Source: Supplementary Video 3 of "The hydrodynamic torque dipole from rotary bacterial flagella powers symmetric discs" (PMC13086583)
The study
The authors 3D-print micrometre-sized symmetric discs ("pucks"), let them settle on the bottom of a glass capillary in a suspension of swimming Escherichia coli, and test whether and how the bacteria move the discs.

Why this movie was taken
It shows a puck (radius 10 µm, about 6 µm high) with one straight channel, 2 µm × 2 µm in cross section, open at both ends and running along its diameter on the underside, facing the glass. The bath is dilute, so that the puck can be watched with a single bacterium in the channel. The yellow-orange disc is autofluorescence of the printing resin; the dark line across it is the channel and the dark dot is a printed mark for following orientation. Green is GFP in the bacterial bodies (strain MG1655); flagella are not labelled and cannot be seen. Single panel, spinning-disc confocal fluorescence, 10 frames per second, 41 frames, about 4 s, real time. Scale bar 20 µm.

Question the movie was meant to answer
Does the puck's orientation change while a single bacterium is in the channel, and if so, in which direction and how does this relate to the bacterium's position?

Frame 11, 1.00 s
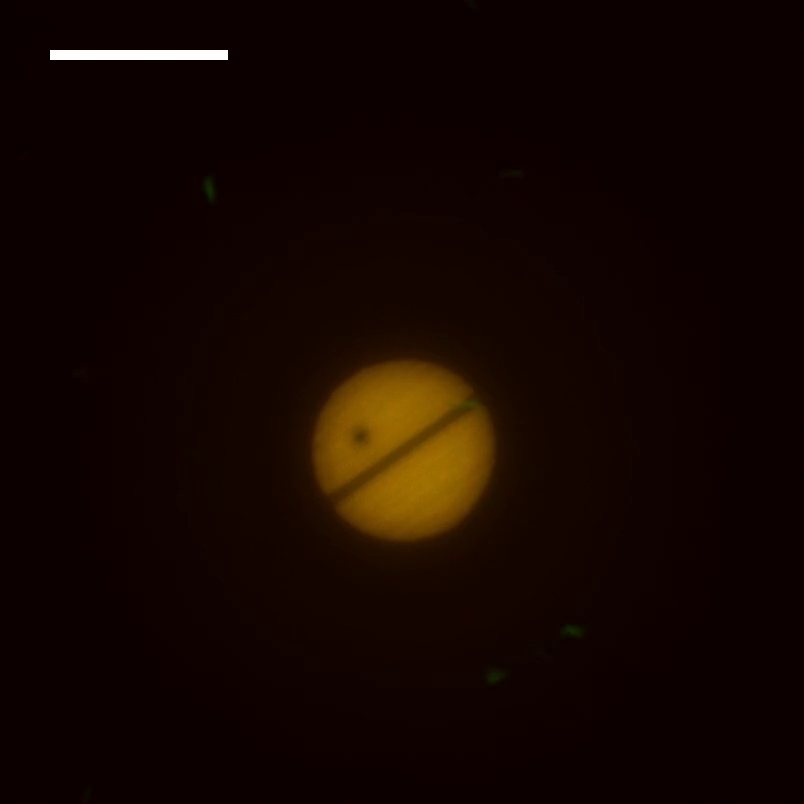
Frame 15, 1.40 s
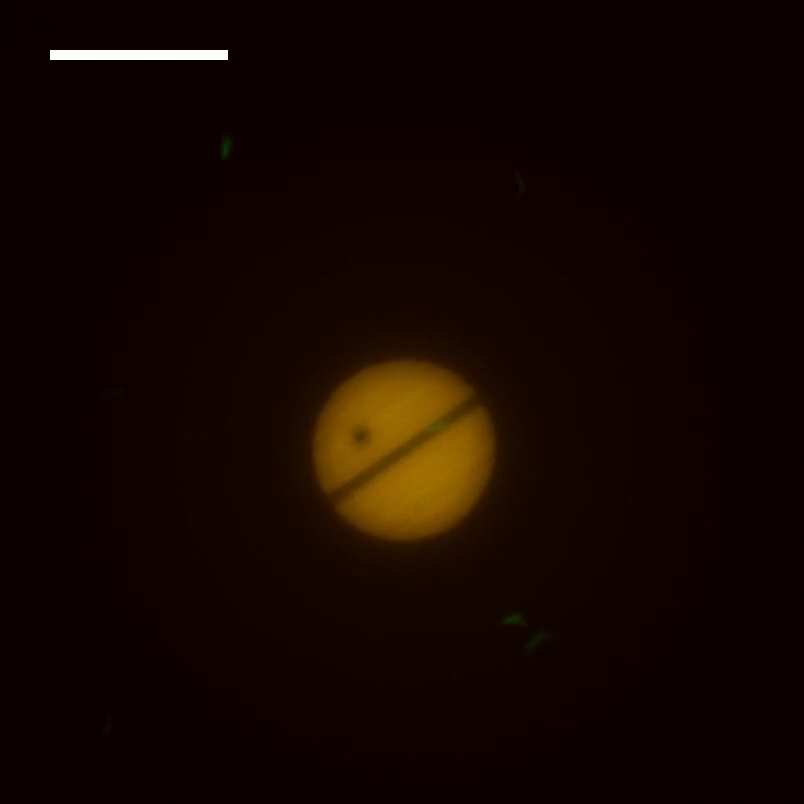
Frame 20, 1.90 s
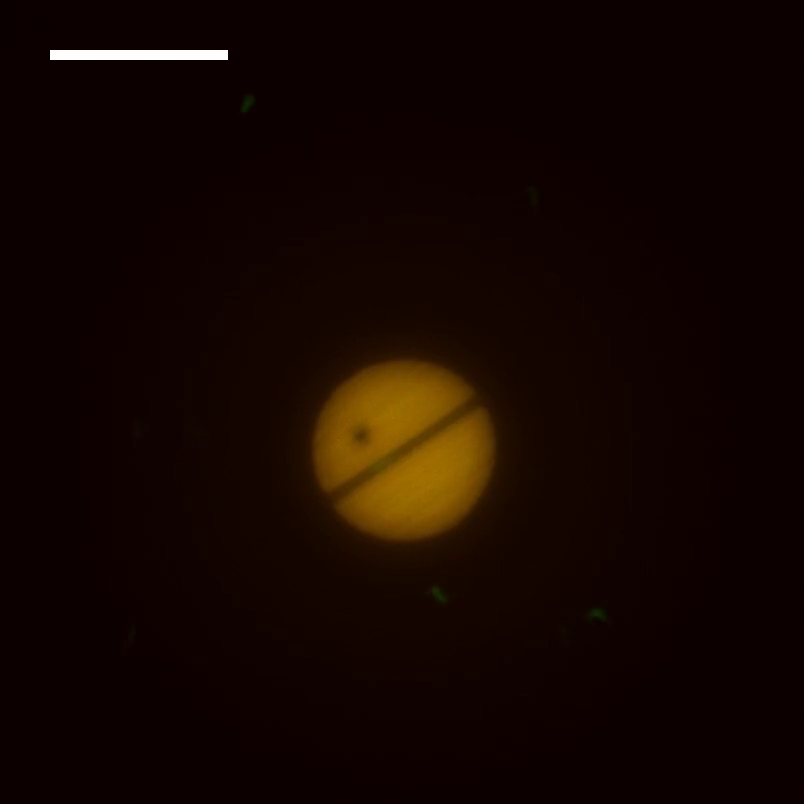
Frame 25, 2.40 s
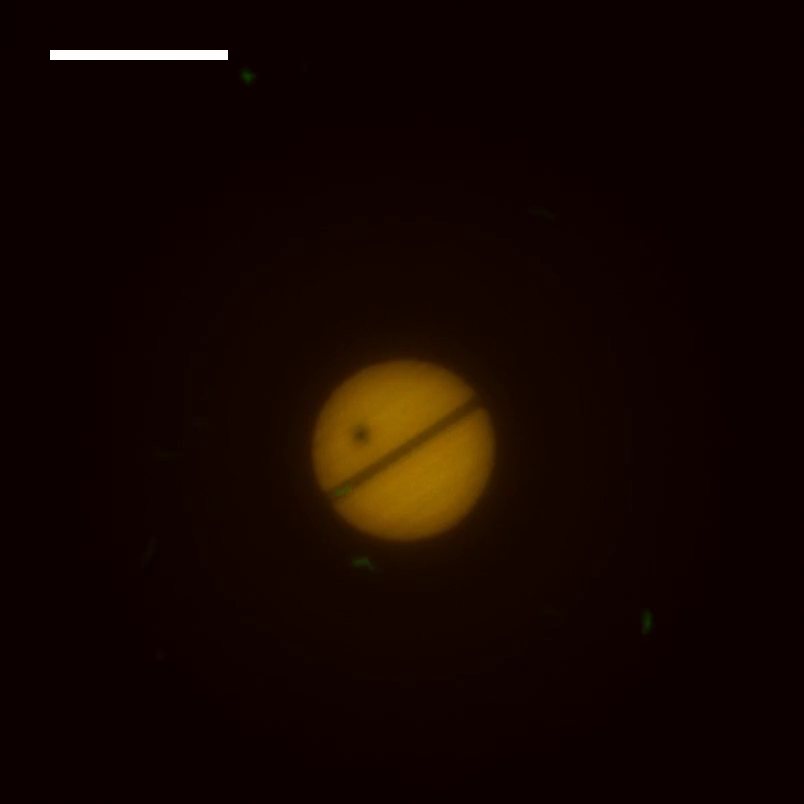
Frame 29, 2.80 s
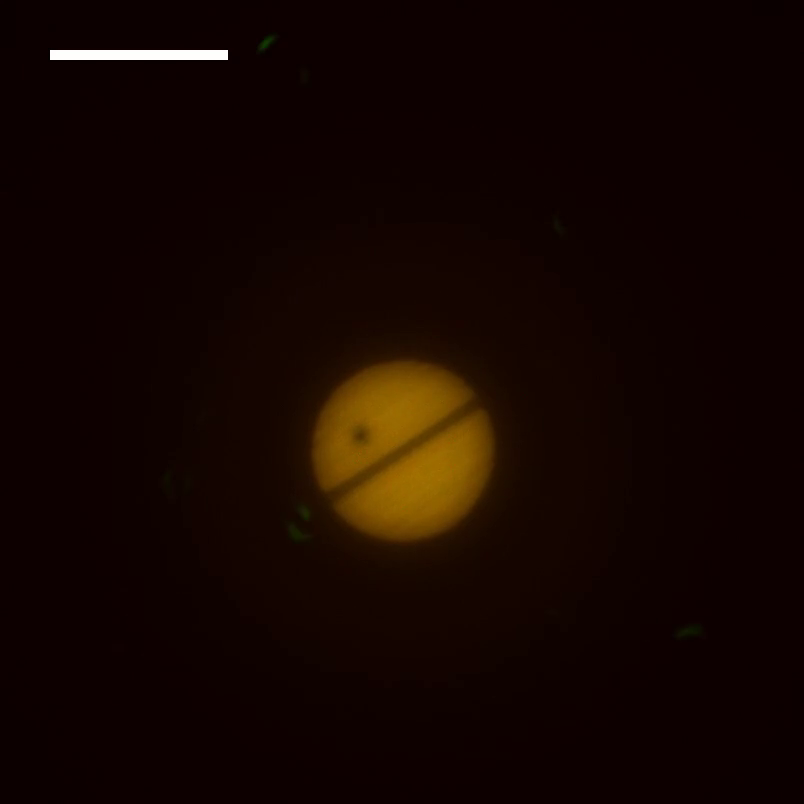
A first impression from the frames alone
The puck turns clockwise in both halves of the transit, with no sign change at the centre. Frames: channel line and printed mark turn clockwise by about 2° in total between roughly 1.1 and 2.5 s. The turn is similar with the body in the entry half and in the exit half, although the body passes the centre at 1.7-1.8 s. Established: body and flagellar bundle rotate oppositely and drag a nearby surface in opposite sideways directions. Inference: a sideways push of constant direction from the body alone would change sign at the centre, whereas a body-bundle couple on the roof would not. So a puck with no built-in handedness may inherit its rotation sense from the chirality of the swimmer. It is one passage, and the turn is small.

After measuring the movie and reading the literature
Disc keeps turning clockwise past mid-transit, once
In one passage of a single E. coli under a symmetric disc, the disc turned about 2° clockwise and did not reverse as the cell passed the centre; the source paper reports and models this clockwise turn, but its plotted crossings mostly reverse well before the exit.

The tests that would settle the cause cannot be run here. There is one transit, flagella are unlabelled, and I found no paralysed or opposite-helix control. What follows separates the one turn seen from the mechanism.

A symmetric disc has no handedness of its own, so its sense of turning must come from what drives it. In this movie the disc turns 2.1-2.4° clockwise while one bacterium crosses beneath it, by channel line and mark and by registration of the disc, which recovers known synthetic turns. The turn does not change sign as the cell passes the centre, in three of three measures. Two give almost equal halves, about 1.0° each; the mark gives 1.21° and 0.48°. The turn begins before entry, is uneven, and reverses by about 1.2° only after the cell has left.

One passage is thin evidence. A disc this size wanders 0.84° in 1.8 s; chance would give a turn this large about 1 time in 100. Against that noise a constant torque fits better than none, and a torque that changes sign at the centre, as from the body alone, adds nothing. This favours the reader's inference at only 2-2.4 standard deviations. A channel-less disc in a much denser bath makes clockwise turns this large in 17% of windows, though this bath is dilute.

The paper supplies the weight. It explains the turn as a couple from counter-rotating body and bundle, independent of position while both are inside. Six of six distinct plotted crossings pass the centre without reversing there; over 12 crossings depth follows body length, not body angle; two of two opposite entries turn clockwise first. In chambers, seven of seven discs in two movies turn clockwise.

The same figures narrow the finding. Between the centre and the exit, all four crossings in Fig. 2c turn back anticlockwise on balance, and the two others in Fig. 2g are roughly flat. A similar clockwise turn in both halves is thus a feature of this clip, not the rule, and a mixture of couple and body push is not excluded by my data. The authors themselves expected reversal at the exit and leave its earlier position unexplained. The late reversal here could be noise or a second cell nearby.

The observation is real for one transit. The inference is partly supported, and already the paper's central claim. That swimmer chirality sets the sense was not tested directly. Nearby papers that I opened do not turn a symmetric object this way. Low interest.

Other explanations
1. Thermal diffusion. For: 1 event, about 2.5 s.d., uneven. Against: P about 0.009 for the total; replicated in 12 crossings. Sole cause here 0.1; it may well set the unevenness, near-equal halves and late reversal (0.5).
2. Body-only push of constant direction. For: wall physics. Against: no improvement in fit in 3 of 3 measures; minima past the centre in 6 of 6 plotted crossings. But those crossings do reverse inside the channel, near 15 µm, so a mixture of couple and body push is not excluded by me. Alone 0.03; mixture 0.15.
3. Steric pushing by a tilted body. Against: correlation with body angle 0.1 over 12 crossings. 0.04.
4. Outside cells. A second cell nears the exit from about frame 25, a few µm from the rim. Could affect frames 27-35, not 9-24. 0.15 for part of the late reversal.
5. Tracking artefact. Three measures agree on sign and total; the mark differs on the second half, 0.48° against about 0.97°. 0.02 for the total.

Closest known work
PMC13086583 (source, opened): same experiment, same clockwise turn, same couple; nothing new remains except the half-by-half numbers and late reversal of this one clip. PMC4438609 (opened, passages): simulated E. coli circling at a wall from counter-rotating body and bundle; the cell turns, no object does. PMC7214458 (opened, passages): E. coli in printed microtunnels; walls fixed. PMC5493761 (opened, passages): rotors driven by thrust, where radial chambers should give zero torque.

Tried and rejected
Intensity centroid replaced by edge-fitted circle; fixed-angle kymograph by one in the puck's frame. Body length (2-4.5 µm, threshold dependent) too unstable to place this event on the depth-versus-length line. Quarter-transit rates not separable from noise. Sideways puck displacement under 0.07 µm gave no usable force test. My earlier reading, that both halves turning alike is what the paper shows, was withdrawn after enlarging Fig. 2c,g.

